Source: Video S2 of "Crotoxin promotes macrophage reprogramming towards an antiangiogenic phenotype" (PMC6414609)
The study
The authors treat macrophages with crotoxin (CTX), the main toxin of South American rattlesnake venom, and test how these macrophages, or the medium they have conditioned, act on endothelial cell behaviours needed for vessel formation.

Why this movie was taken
It is the CTX condition of a time-lapse wound-healing assay; Video S1 is the counterpart with supernatant from untreated macrophages. Mouse thymic endothelial cells (t.End.1) were grown on type I collagen and a cell-free strip was made in the monolayer. Rat peritoneal macrophages had been given 12.5 nM CTX for 2 h, washed and kept 24 h in fresh medium; that supernatant was put on the endothelial cells. Single panel, greyscale transmitted light, no fluorescent marker described, 10x objective, InCell Analyzer 2200. The legend says filming lasted 24 h; the frame interval of this file is uncertain, and no clock or scale bar is visible in the frames supplied. The legend describes sparsely plated cells, but the main text calls this video wound healing, which fits the frames.

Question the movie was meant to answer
How do the endothelial cells and the width of the cell-free strip behave over time in this supernatant?

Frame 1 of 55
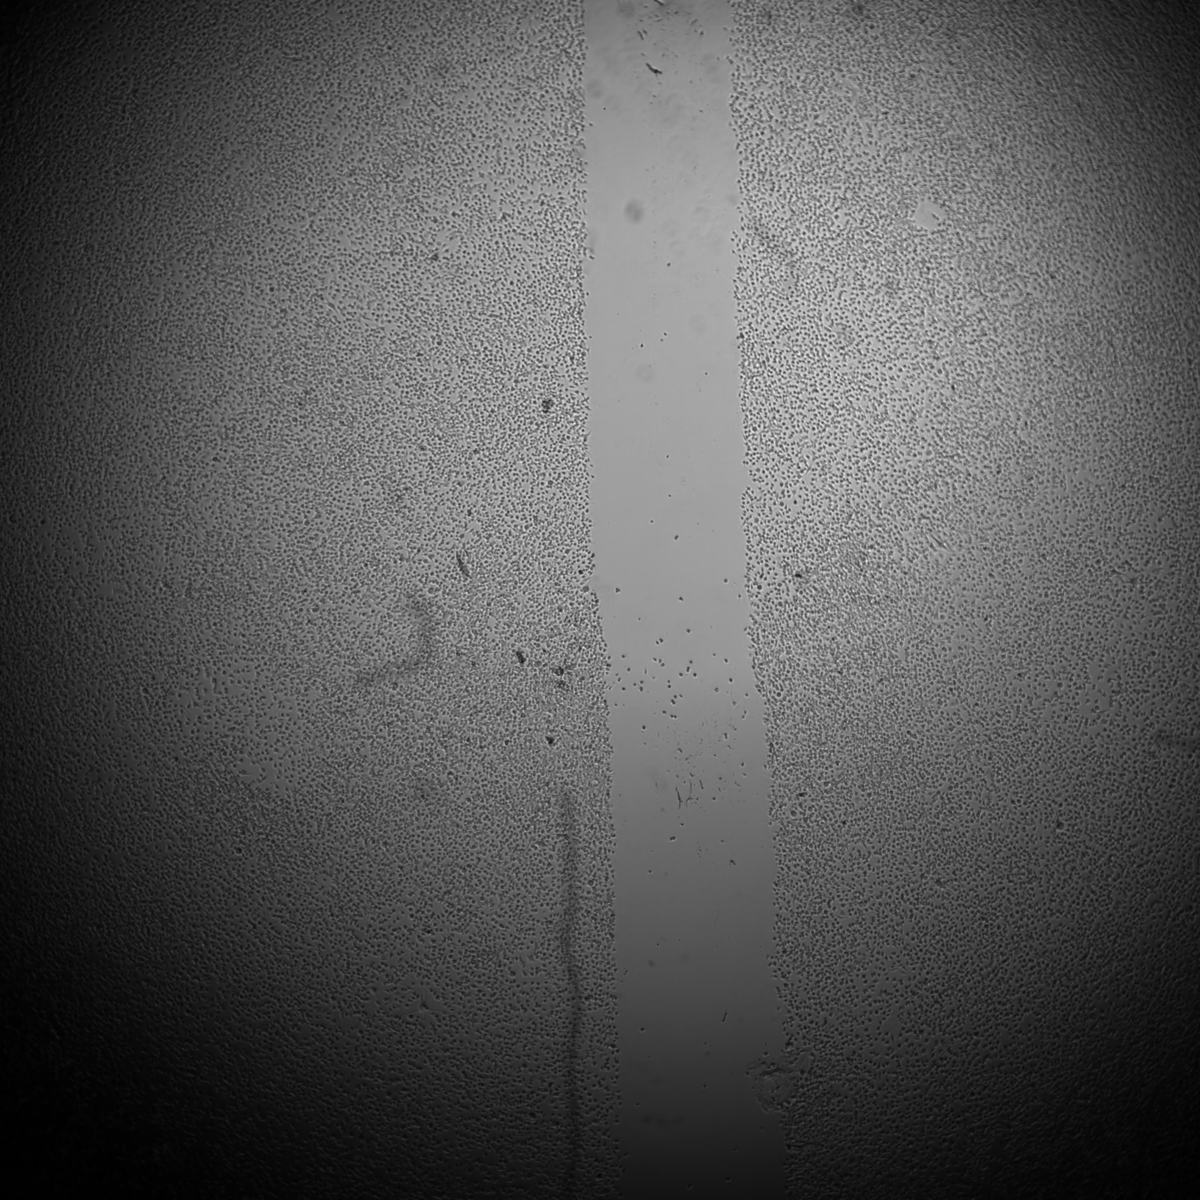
The system is a sheet of mouse thymic endothelial cells that has lost contact with its neighbours along two facing edges. In other endothelial monolayers, edge cells respond to such free space by polarising toward it: Rac-driven actin assembly pushes out lamellipodia, integrins grip the collagen, and actomyosin pulls the cell body forward, while cadherin junctions draw the followers along. Division can add cells over 24 h, so closure is not purely migration.

The experiment asks whether macrophages exposed to crotoxin secrete something that changes this response. Because the toxin was washed away before the medium was conditioned, the endothelium should meet mainly macrophage products, probably a mix of lipid mediators, cytokines and matrix-modifying enzymes, though carried-over toxin cannot be excluded from the movie.

At this point the endothelium has not visibly begun to invade. Both margins are abrupt and nearly straight, and the strip spans many cell diameters, with only scattered small bodies in it, probably loose cells or debris. Behind the margins the cells are densely packed and look compact, many as small, rounded, dark bodies, which suggests they are not fully spread. No broad protrusions are resolved at the edges, but thin lamellipodia could be missed at this magnification.

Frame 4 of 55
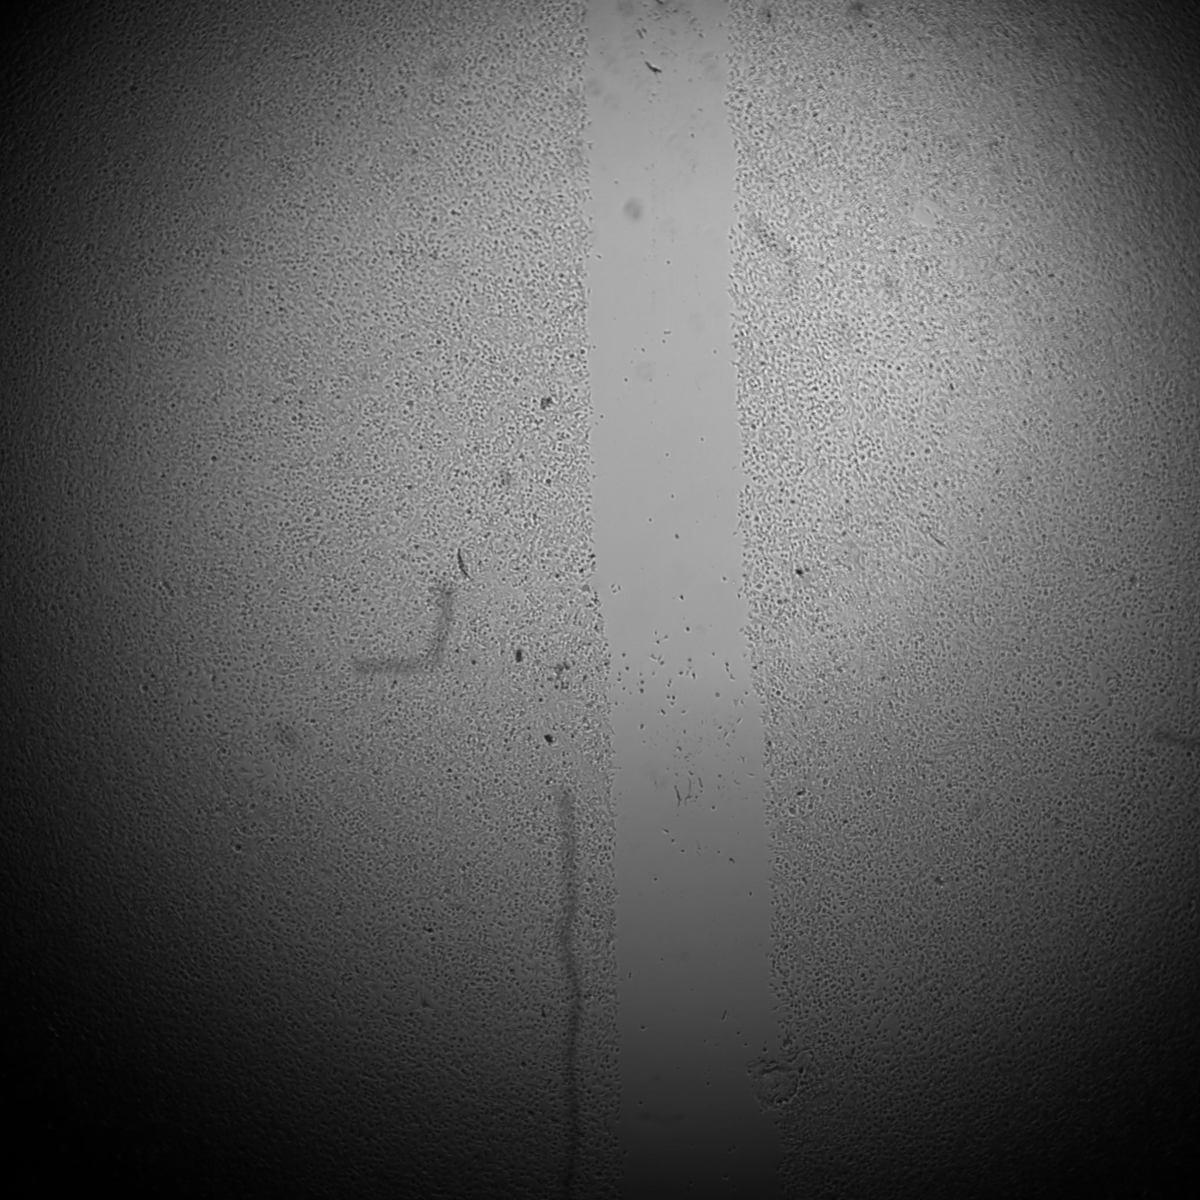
The endothelial cells flatten quickly, and the strip is already beginning to narrow. Many of the compact, dark bodies behind both margins give way to larger, flatter, lower-contrast outlines, and the spaces between them fill in, progressively over these frames. This fits cells spreading on collagen: integrins engage the matrix, Arp2/3-driven actin pushes the membrane outward, and contacts form with neighbours. A slight focus change may contribute, but the larger bodies lying still in the strip keep their contrast while the sheet's texture falls by more than a third, so most of the change belongs to the cells. Several bodies in the strip also elongate, and one clump separates into a group of small cells; these are probably living cells spreading, rather than all debris.

The strip has narrowed by about 4–8% from both sides, and edge cells begin to poke outward. Much of this early gain may be edge cells flattening outward before any cell body travels far. A small bare patch inside the sheet stays open. The spreading cannot be credited to crotoxin-treated macrophages, since the endothelium in the counterpart movie flattens in the same way.

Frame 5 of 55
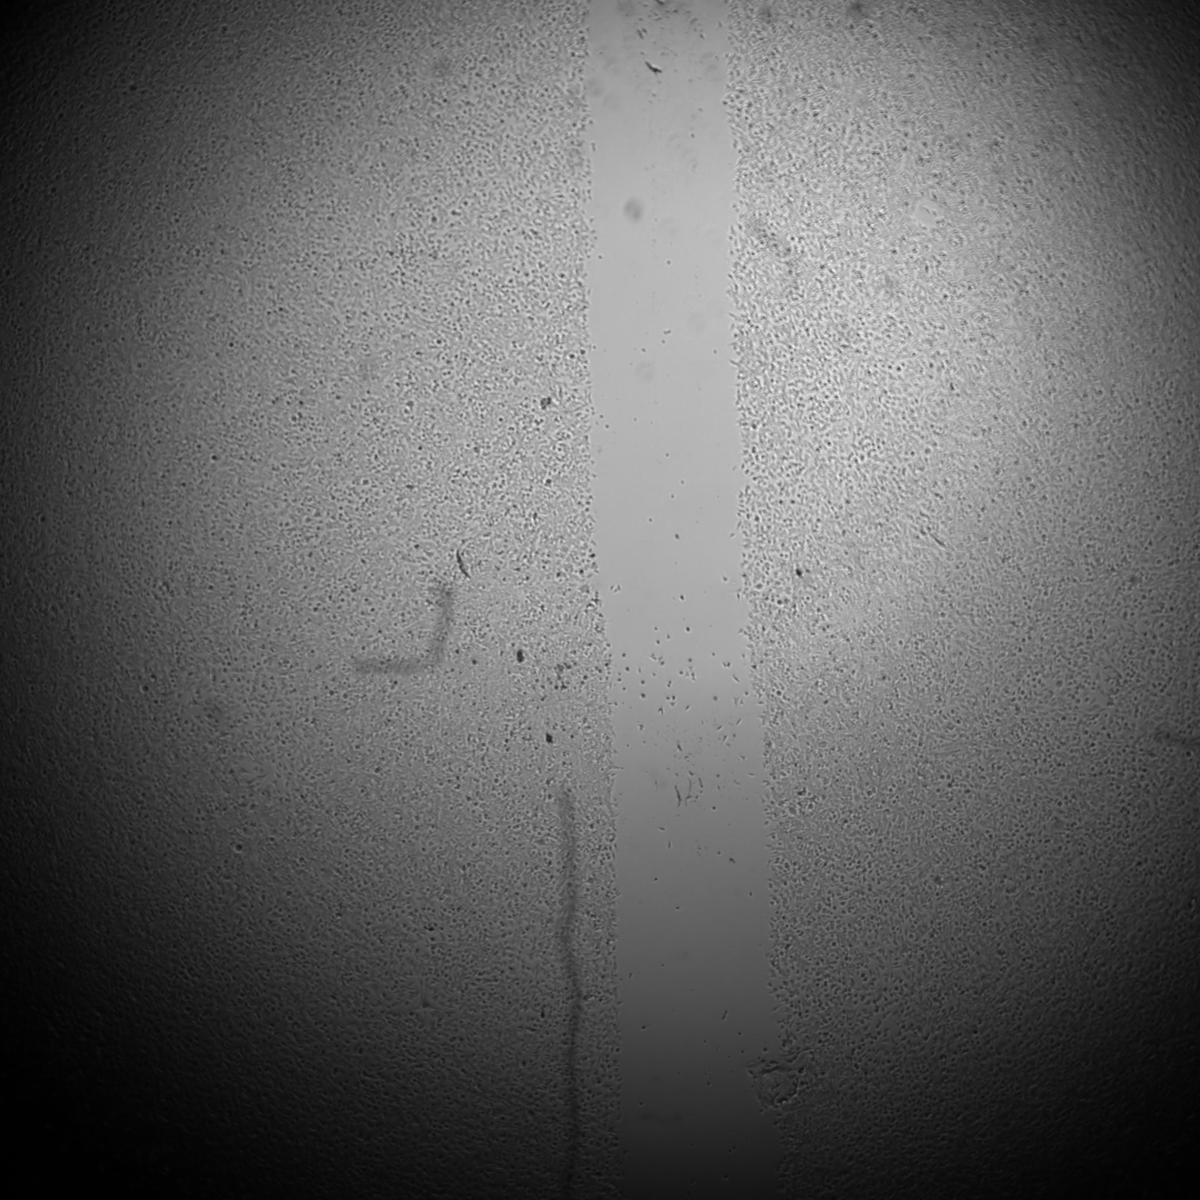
The endothelium keeps spreading, and its margins continue to edge inward by a very small amount. Behind both margins, somewhat fewer cells appear as compact dark bodies and more as pale, flattened or short spindle outlines, probably through integrin adhesion and actin-driven extension on collagen.

At the margins, a few edge cells lie obliquely or poke into the strip, some with a fine process, so the border is uneven at the scale of single cells. The strip loses only about 2% of its starting width in this step, but it does so in the same direction as over the preceding frames. These are probably early, uncoordinated protrusions adding up with outward flattening; a collective advance would shift the rows behind as well, and they stay in place. Most isolated bodies in the strip also hold their positions, arguing against rapid migration by those cells.

A small bare patch inside the sheet remains open, with one or two small bodies in it, so spreading by its surrounding cells has not filled it. One step this small cannot show whether the macrophage supernatant is slowing closure.

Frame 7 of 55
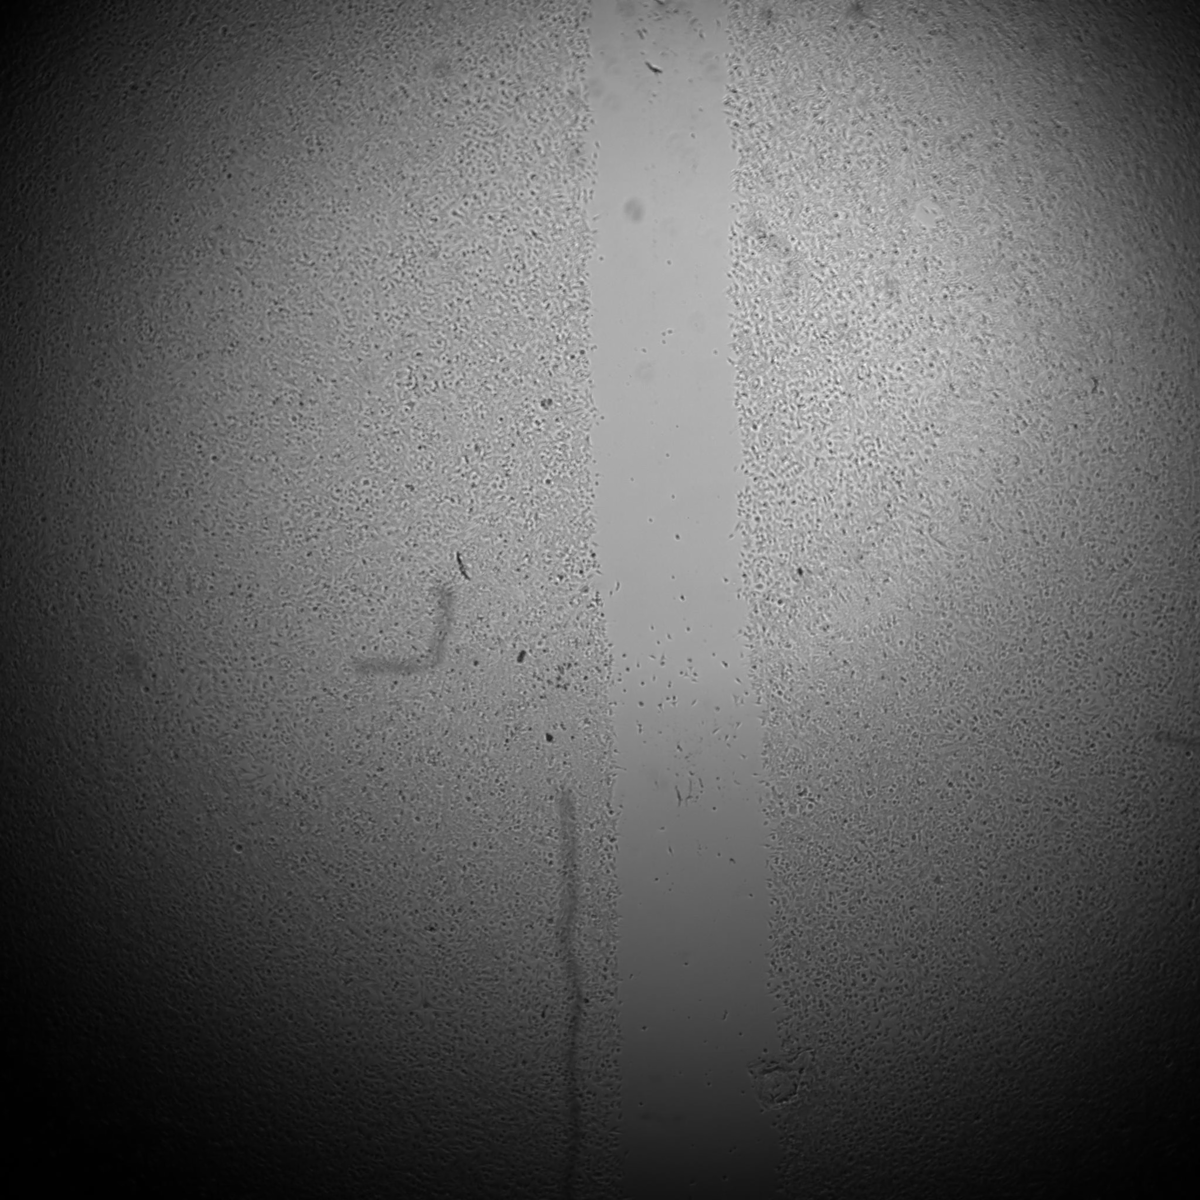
The endothelial sheet is creeping inward slowly, led by its outermost cells. More edge cells lie just proud of the border or tilt into the strip, leaving it slightly more ragged. The gain since the previous note is only about 2–4% of the starting width, but it adds to the earlier steps, so the strip is now roughly a tenth narrower than at the start. Individual cells are probably extending protrusions and flattening outward before their traction is coordinated. In other endothelial monolayers, leader cells connect to followers through actin cables and adherens junctions and head migrating clusters (PMC4776176); no such clusters are seen here, and rows several cells behind the edge do not move.

Most small bodies within the strip keep their places, so they are not migrating appreciably and some may be debris. The small cells released from the clump near one margin have become elongated, so these are alive and spreading.

Many dark bodies remain distinct beside the strip, but the sheet as a whole continues to lose its compact texture as cells flatten. This slow start cannot be attributed to the macrophage supernatant.

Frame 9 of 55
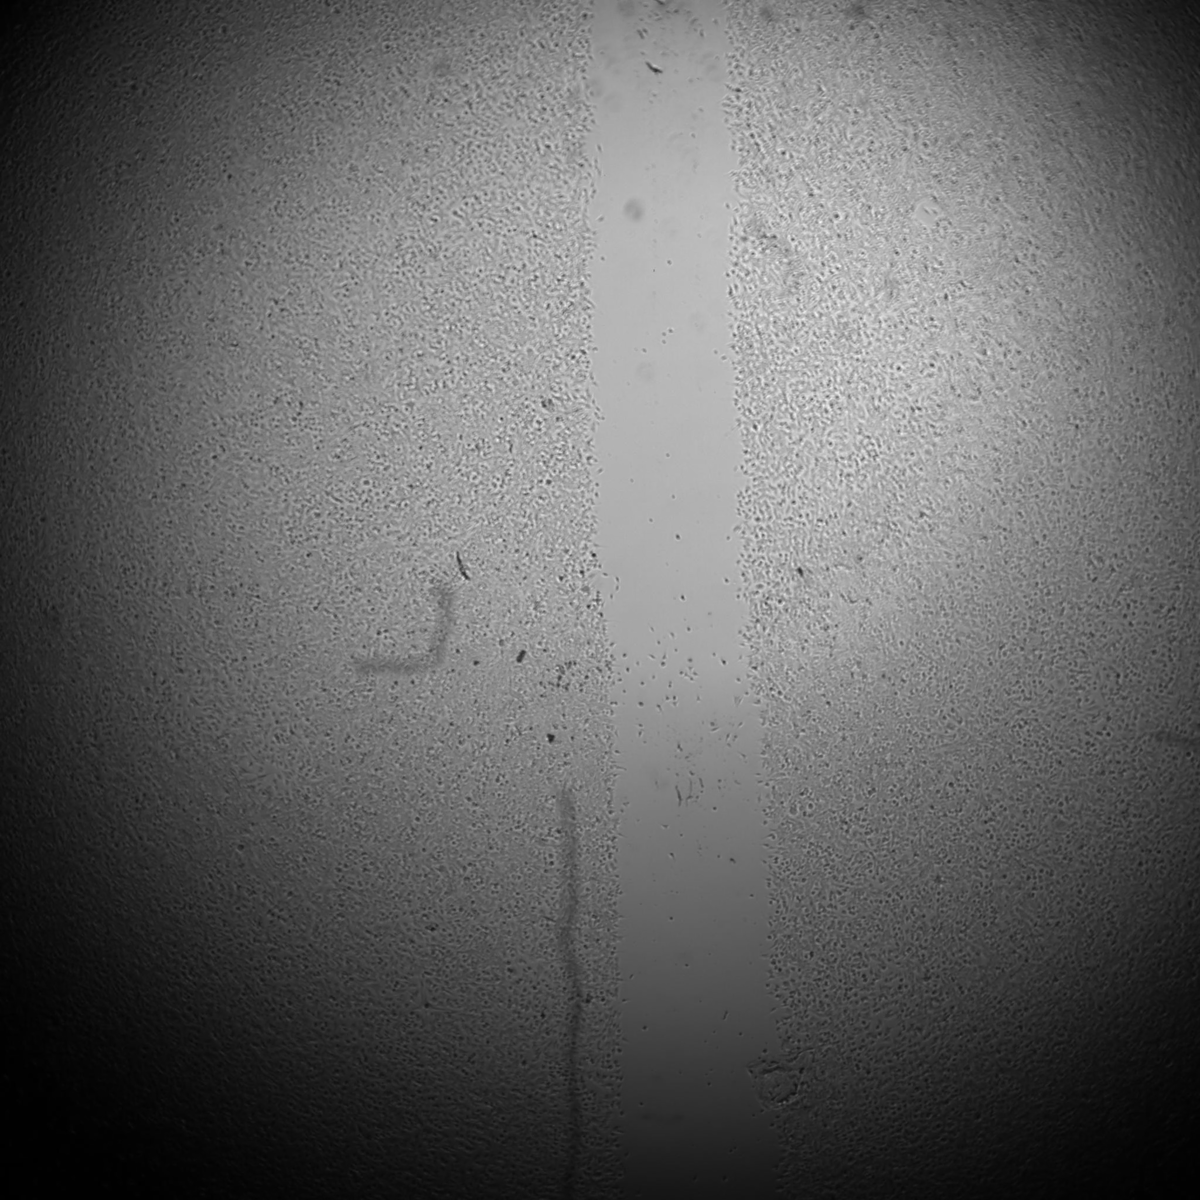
The endothelial edge goes on advancing slowly; there is no true standstill before migration. Over these two frames the strip loses about 1–3% of its starting width, and since the first frame it has narrowed by roughly 9–15%, from both sides. A few edge cells sit farther out or have changed tilt, and some send fine, straight processes onto the bare collagen. That fits cells gripping the matrix with slender protrusions, whose adhesions probably carry enough traction to move the outermost cells but not the rows behind.

Behind the margins, the cells keep the paler, more continuous texture they gained earlier, with little further change, so the rapid flattening seems largely finished.

Most isolated bodies in the strip keep their positions. An exception lies close to one margin, where the elongated cells from the earlier clump, with an edge cell beside them, now form a loose chain just ahead of the sheet; a few stranded cells can therefore help the front outward locally. The slow pace could be ordinary for these cells or reflect the macrophage supernatant.

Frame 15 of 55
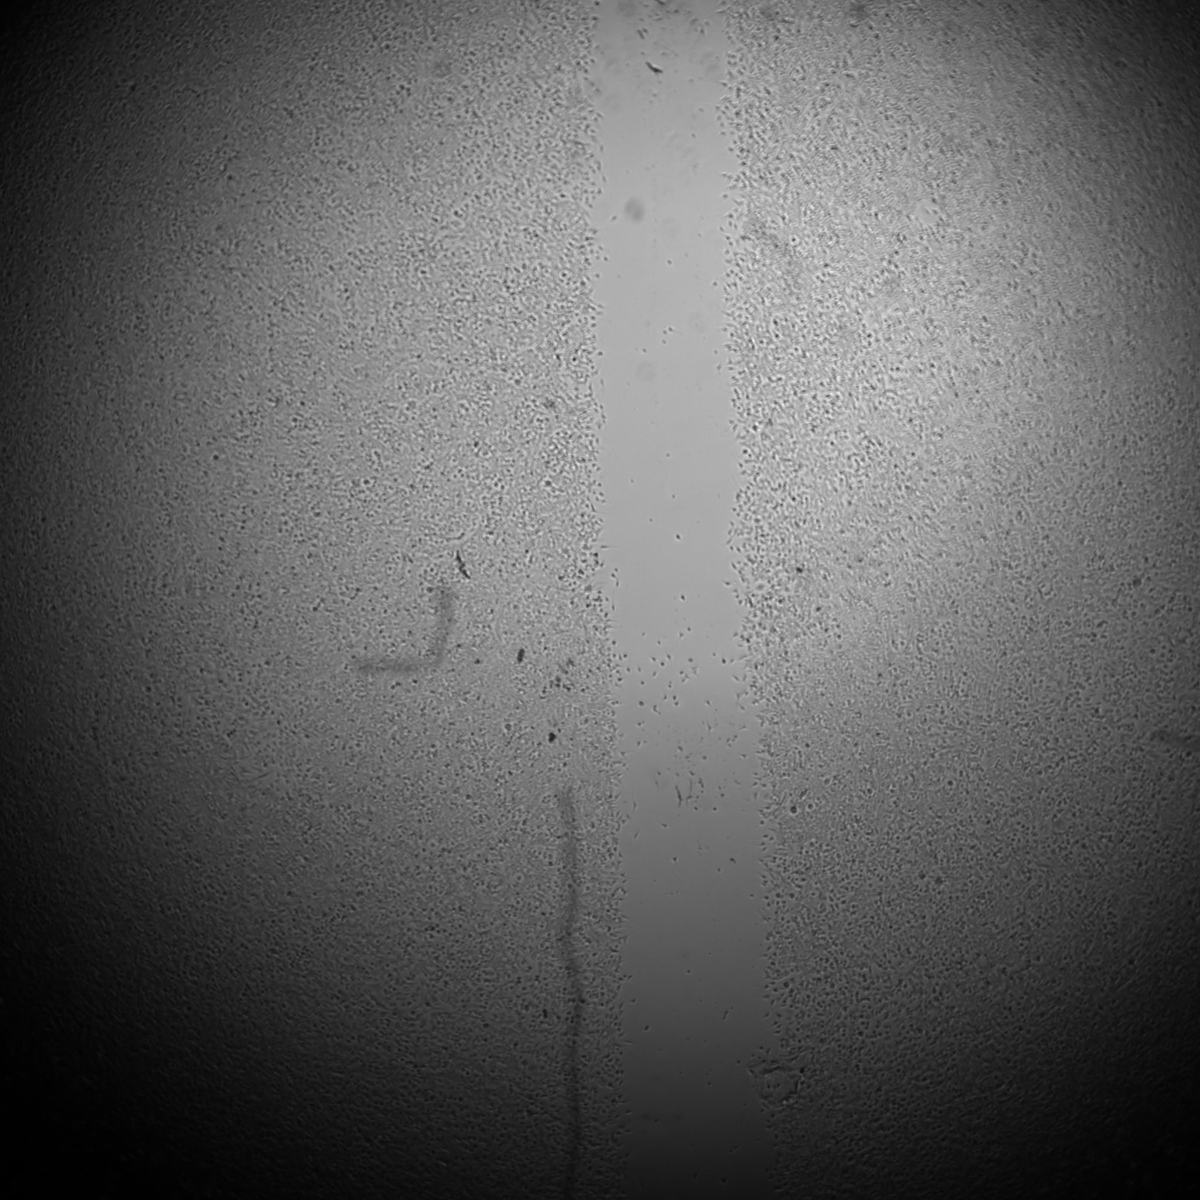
The endothelial sheet continues the inward creep that began in the first frames: both margins move farther into the strip. The advance in this interval is less than one compact-cell spacing per side, but it occurs along much of both borders. The strip loses another 5–7% of its starting width and is now about 14–20% narrower than at the start. The gain builds gradually, without a sudden jump.

The fronts are also more ragged, with edge cells tilted or projecting into the bare collagen, some by long fine processes, and cells close behind them. This probably means that adhesions at the front hold long enough for actomyosin to pull cell bodies forward. The outermost rows shift slightly with them, while rows several cells deeper stay put, so the front is being drawn out more than pushed by the whole sheet. No long leader-led fingers have formed.

Most isolated bodies in the strip keep their positions, so the narrowing comes mainly from the margins, apart from the few cells near one edge that the front has now reached. The macrophage supernatant therefore does not abolish forward movement.

